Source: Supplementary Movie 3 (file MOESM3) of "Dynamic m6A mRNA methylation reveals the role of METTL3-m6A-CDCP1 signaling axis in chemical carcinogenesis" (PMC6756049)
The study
The authors transform human epithelial cells with chemical carcinogens, profile m6A mRNA modification, and test what the methyltransferase METTL3 and the oncogene CDCP1 do in transformed uroepithelial and bladder cancer cells.

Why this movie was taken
It is part of the loss-of-function migration tests. The cells are SV-HUC-1 human uroepithelial cells transformed with cadmium (10 µM CdCl2 for 8 weeks, then 2 weeks without), with CDCP1 knocked out by CRISPR. Companion movies show Cd-SV-HUC-1-V2 cells (presumably the vector control) and METTL3-knockout cells. A confluent layer was scratched with a 96-pin WoundMaker and scanned hourly in an IncuCyte. Single panel, phase contrast, no fluorescent marker. Colours are software overlays not defined in the paper: olive-yellow presumably marks area scored as cell-free, blue presumably original scratch area no longer scored as cell-free. The printed clock runs from 0:00 to 20:00 h. No scale bar.

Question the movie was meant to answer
How do cadmium-transformed cells lacking CDCP1 behave at a scratch wound over time, compared with control cells?

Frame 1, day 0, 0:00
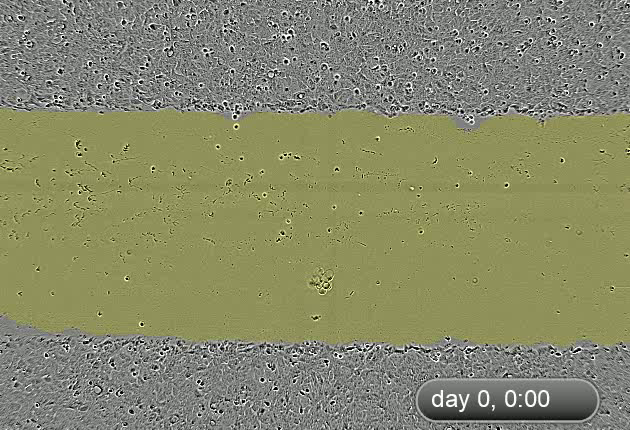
Two sheets of cadmium-transformed human urothelial cells, lacking CDCP1, face each other across a fresh wound, and neither has yet visibly begun to close it. In epithelia generally, losing neighbours on one side releases edge cells from contact constraint. Rac- and Arp2/3-driven actin pushes out lamellipodia, integrins grip the substrate, and cells behind follow through their junctions, while division can add cells more slowly. CDCP1 is a transmembrane protein that, in other cancer cells, is phosphorylated by Src-family kinases and recruits PKCδ, loosening adhesion and favouring migration. The knockout therefore asks how much transformed cells depend on this signal to advance; only comparison with the control movie can answer that.

At 0:00 the cells form a dense layer on both sides and the gap spans roughly half the field's height. The margins are nearly straight, with few outward extensions, as expected when cells have just been sheared away. Rounded, phase-bright cells at the edges were probably damaged or loosened by the scratch; those deeper in the layer could be mitotic, dying or loosely attached. The cell-free zone holds scattered fragments, isolated round bodies and one rounded clump, probably remnants of removed cells. Whether any are viable cannot be told yet.

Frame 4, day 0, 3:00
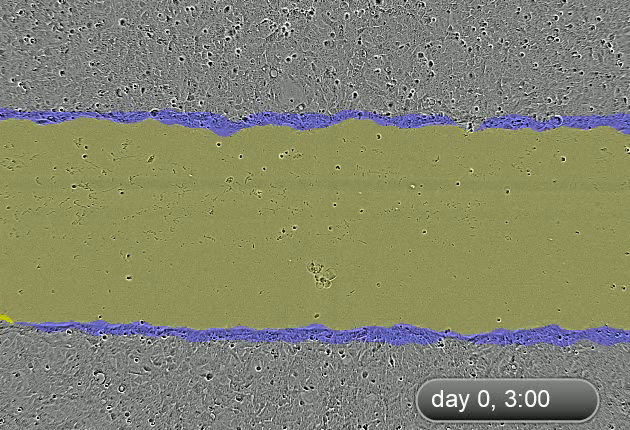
Both sheets have begun to close the wound, most likely because edge cells are flattening and crawling onto the exposed surface. Over three hours the gap narrows by roughly an eighth, in nearly even hourly steps. Both margins advance from the first hour, each by about 2% of the original gap; the upper one only seems to hang back in the overlay because the field itself shifts slightly. The crowded, rounded cells at the cut edges give way to a flatter, continuous band, so early gain probably combines recovery from shearing, spreading and Rac-driven protrusion. Division alone is unlikely to produce such an even advance this quickly.

The fronts become gently wavy but stay joined to the cells behind, with no clear escape of single cells, which suggests that junctions hold the sheet together. CDCP1 is therefore not strictly required to start moving, though its effect on speed needs the control. Most isolated bodies in the gap stay rounded and nearly still, and the clump rearranges without spreading, so they contribute little to closure.

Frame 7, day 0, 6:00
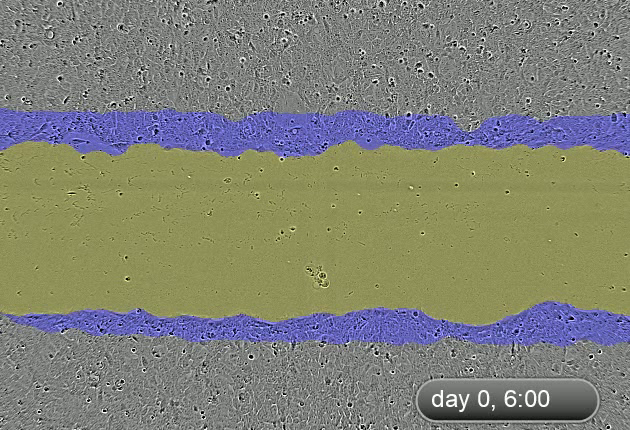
The two sheets have moved from recovery into sustained collective migration. The gap loses nearly a fifth of its 3:00 width, more than in the first three hours, and narrows hour by hour without a clear pause. The upper sheet gains about half as much ground again as the lower, although both had started together, so the two sides differ locally, perhaps in scratch damage, density or protrusion.

Both fronts become more lobed. One bulge in the upper front pushes ahead by 5:00, then holds while its flanks catch up by 6:00; the lower front builds broad lobes separated by a slower bay. In other epithelia, leader cells pull followers through cadherin junctions, which would fit, but uneven local density could also do this. No cell visibly breaks away, so these CDCP1-lacking cells still protrude and stay coupled.

In the clump, a swollen, clear sphere disappears, leaving compact granular bodies, probably dying cells. The fronts reach a few loose bodies without stalling.

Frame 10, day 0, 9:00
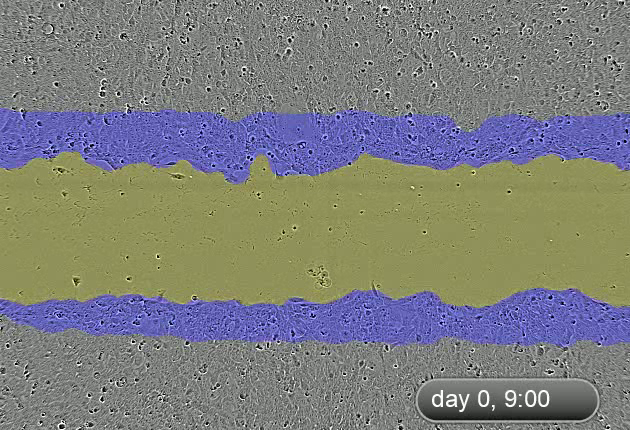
Both sheets keep migrating collectively, and the gap loses about another fifth of its 6:00 width, with the two fronts now contributing almost equally. The lower sheet advances by similar hourly steps, keeping its broad lobes and the bay between them; the upper one gains most between 7:00 and 8:00. Cadmium-transformed cells without CDCP1 therefore show no clear sign yet of running out of motility.

The upper front becomes more uneven. By 9:00 a narrow finger leads beside a deep notch, probably reflecting local differences in protrusion and pulling between neighbours. Two irregular or elongated cells now lie just ahead of the scored edge, where lobes lay at 8:00. They may be loosening from the sheet, but thin lamellae missed by the scoring could still connect them.

At the lower front, one cell has probably broken away. A slender process projects from the edge at 8:00; by 9:00 an angular cell sits alone a short way ahead of that spot, with a faint thread trailing back to the sheet, as a retraction fibre would. Cohesion is therefore not absolute. A pale sphere near the lower front at 7:00–8:00 is replaced by a compact body, possibly a dying cell.

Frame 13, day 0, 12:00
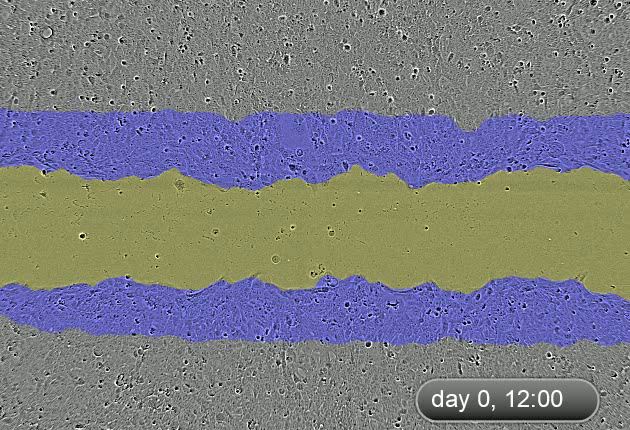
Both cell sheets continue collective migration, and the gap loses about another fifth of its 9:00 width, shared equally between them. Ground gained per hour is nonetheless lower, about 4% of the original gap against nearly 5% in the previous three hours, so closure is beginning to slow well before the fronts meet. More than half the original wound has closed without an obvious stall; whether these cells lacking CDCP1 are slower than controls remains open.

The upper finger barely advances at first while neighbouring cells fill most of its notch by 10:00. It then moves on as a broad lobe, consistent with junctions and shared tension restraining leaders and drawing laggards forward.

The angular cell that had left the lower front elongates by 10:00 and moves on toward the upper sheet, then is rounded and phase-bright at 11:00–12:00. Rounding could mean mitosis or detachment; no division is seen. A second cell, ahead of the upper front, changes shape but stays separate, and a smaller angular one lies farther out, so individual cells persist in the gap but are few. The clump dwindles as the lower front reaches it, consistent with dying cells.

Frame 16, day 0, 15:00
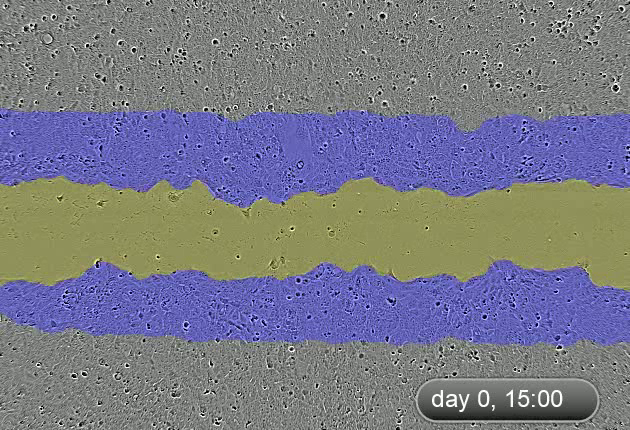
Both sheets keep migrating collectively, with equal advances, and the gap loses about another fifth of its 12:00 width. Roughly three fifths of the original wound is now closed. Progress is about 3% of the original gap per hour, slightly below the previous interval, perhaps as edge cells stretch; its link to CDCP1 needs the control.

Leadership changes locally. The foremost upper lobe spreads a broad, clear lamella by 13:00, its tip then holds at 14:00 while its flank catches up, and by 15:00 it advances again behind a small triangular projection, probably an active protrusion. A lower lobe reaches a rounded body at 14:00, but its scored tip recedes by 15:00, through retraction or missed thin lamella.

Single cells also seem to leave the upper sheet. A bright, rounded cell at its rim at 12:00 is replaced by two adjoining bodies at 13:00, perhaps a division, and at 14:00 an angular cell lies free just ahead. Farther along, a dark body at the edge at 14:00 gives way to a free, angular cell at 15:00. The rounded, formerly angular cell probably drifts back, reaching the lower front at 15:00; rounding for hours favours detachment over normal mitosis. The granular cell ahead of the upper front keeps pace with it.

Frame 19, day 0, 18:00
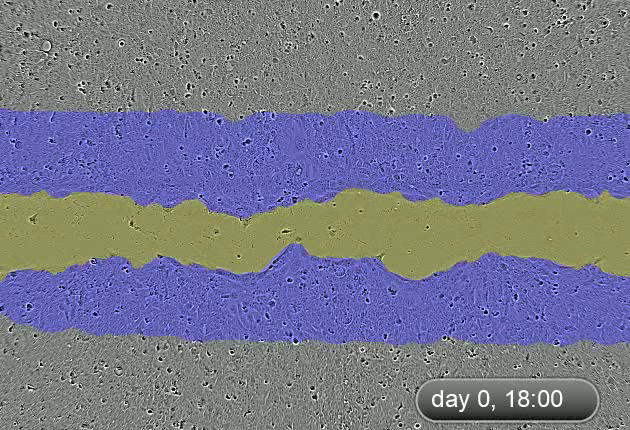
Both sheets still migrate collectively and almost equally, and the gap loses about a quarter of its 15:00 width, leaving roughly 70% of the wound closed. Ground gained per hour is close to that of the previous interval, so the earlier slowing has largely levelled off.

The triangular projection on the upper lobe lengthens into a spike by 16:00, then shortens by 18:00 while the lobe's tip holds, probably through retraction or engulfment by the lobe. Opposite it, the lower sheet raises a new lobe at 16:00. Its 17:00 setback could be thin lamella missed by scoring; by 18:00 it is a steep peak. A neighbouring bay barely advances, and the bays' smooth arcs suggest tension along the edge, perhaps from actomyosin cables.

Small angular cells now crawl in the open gap. One, probably shed by the upper front, lies ahead of it at 15:00 and in mid-gap by 17:00; another shifts and changes shape hourly, so limited individual migration accompanies the sheets. The rounded cell that reached the lower front is probably the elongated cell attached there at 16:00–17:00, which would argue against its death. The granular cell ahead of the upper front is no longer separate by 17:00, so it probably joined the sheet.

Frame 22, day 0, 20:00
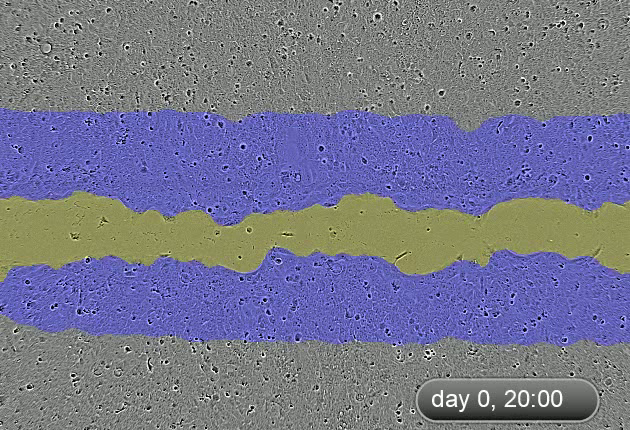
Both sheets are still migrating collectively when the recording ends, but more slowly. The gap loses about a sixth of its 18:00 width in two hours, roughly a third less ground per hour than in the previous interval, with the two sides contributing almost equally. Roughly three quarters of the wound is closed and the fronts have not met, so contact between them cannot explain the drop. Any deficit caused by CDCP1 loss must be judged against the control at the same times.

The steep lower peak stops leading: its tip shifts sideways and broadens into a shoulder, consistent with followers catching up while the leader loses traction. Two upper lobes push forward around a smoothly arched bay, which would fit tension along its edge. Along the lower front, slender processes reach into the gap, probably elongated leader cells or retraction fibres. A small notch opens beside granular bodies, through local retraction or unscored cells.

A few cells still move on their own. One small, angular cell lies alone in the gap at 18:00 and again, nearer the lower front, at 19:00 if it is the same cell; at 20:00 two such cells occupy the gap. Individual migration is therefore a minor but real part of this wound.

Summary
These cadmium-transformed urothelial cells, lacking CDCP1, close a wound mainly as two cohesive sheets. Edge cells probably pull forward by lamellipodia, with followers coupled through junctions; phase contrast shows the movement but not these molecules. At 0:00 the cut edges are dense and nearly straight. By 3:00 crowded margins have flattened and both have advanced from the first hour. The sheets move fastest from 3:00 to 6:00, forming broad lobes and bays, and just over half the wound is closed at 12:00. Slower parts of the edge repeatedly catch up with leading lobes, consistent with mechanical coupling.

Advance peaks near 5% of the original gap per hour at 3:00–6:00, falls to about 4% by 9:00–12:00, about 3% from 12:00 to 18:00 and about 2% at the end, leaving about three fifths closed at 15:00 and three quarters at 20:00. The fronts never meet. A few small, angular cells leave the sheets: one probably detaches from the lower front between 8:00 and 9:00, others probably from the upper front at 13:00–15:00, and some crawl in the gap until 20:00. A clump of probably dying cells dwindles as the lower front reaches it. The contribution of division is unknown.

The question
The movie shows clearly how the knockout cells behave: 0:00, 6:00, 12:00, 15:00 and 20:00 record continuous, largely cohesive advance, with the wound about three quarters closed but still open at the end. CDCP1 is therefore not strictly required for these cells to start or sustain migration, assuming the knockout is complete, which the movie does not verify.

The companion movies give a first comparison, from one wound each and similar starting widths. In the presumed vector control about 22% is closed at 3:00, 41% at 6:00, 70% at 12:00 and 89% at 18:00, and no open gap is scored at 20:00. The CDCP1 knockout reaches about 13%, 29%, 54%, 73% and 77% at those times. It is therefore slower, most of all in the first three hours, which fits a weaker start as well as a lower speed. METTL3-knockout cells reach about 65% at 20:00. Replicate wounds, matched density and a measure of proliferation are needed before this deficit is assigned to migration and to CDCP1.

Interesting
First, advance slows before the fronts meet, so contact inhibition between them is not the cause. The presumed vector control slows too, from about 7% of its gap per hour in the first three hours to about 3% by 12:00–18:00, so slowing is not peculiar to CDCP1 loss. Edge cells may be stretched, or medium factors depleted. The slowing is fairly certain, its cause is not. Tracking cell area and speed, with medium renewal and a division blocker, would separate these.

Second, bays become smooth arcs between lobes, clearest at 20:00. They could mark contractile actomyosin cables, or simply slower cells; I am moderately sure of the shape, unsure of the mechanism. Imaging myosin and actin, then cutting the edge by laser or inhibiting ROCK, would test this.

Third, a smooth, texture-poor patch in the upper sheet lies near the original edge at 6:00, and probably the same one lies within the newly covered zone at 12:00, 15:00 and 20:00, larger and by then about as featureless as the bare gap. It could be a hole opening in a stretched sheet, or one very large, flat cell, perhaps polyploid or senescent. Confidence is low. Membrane and DNA labels with a senescence stain would tell.

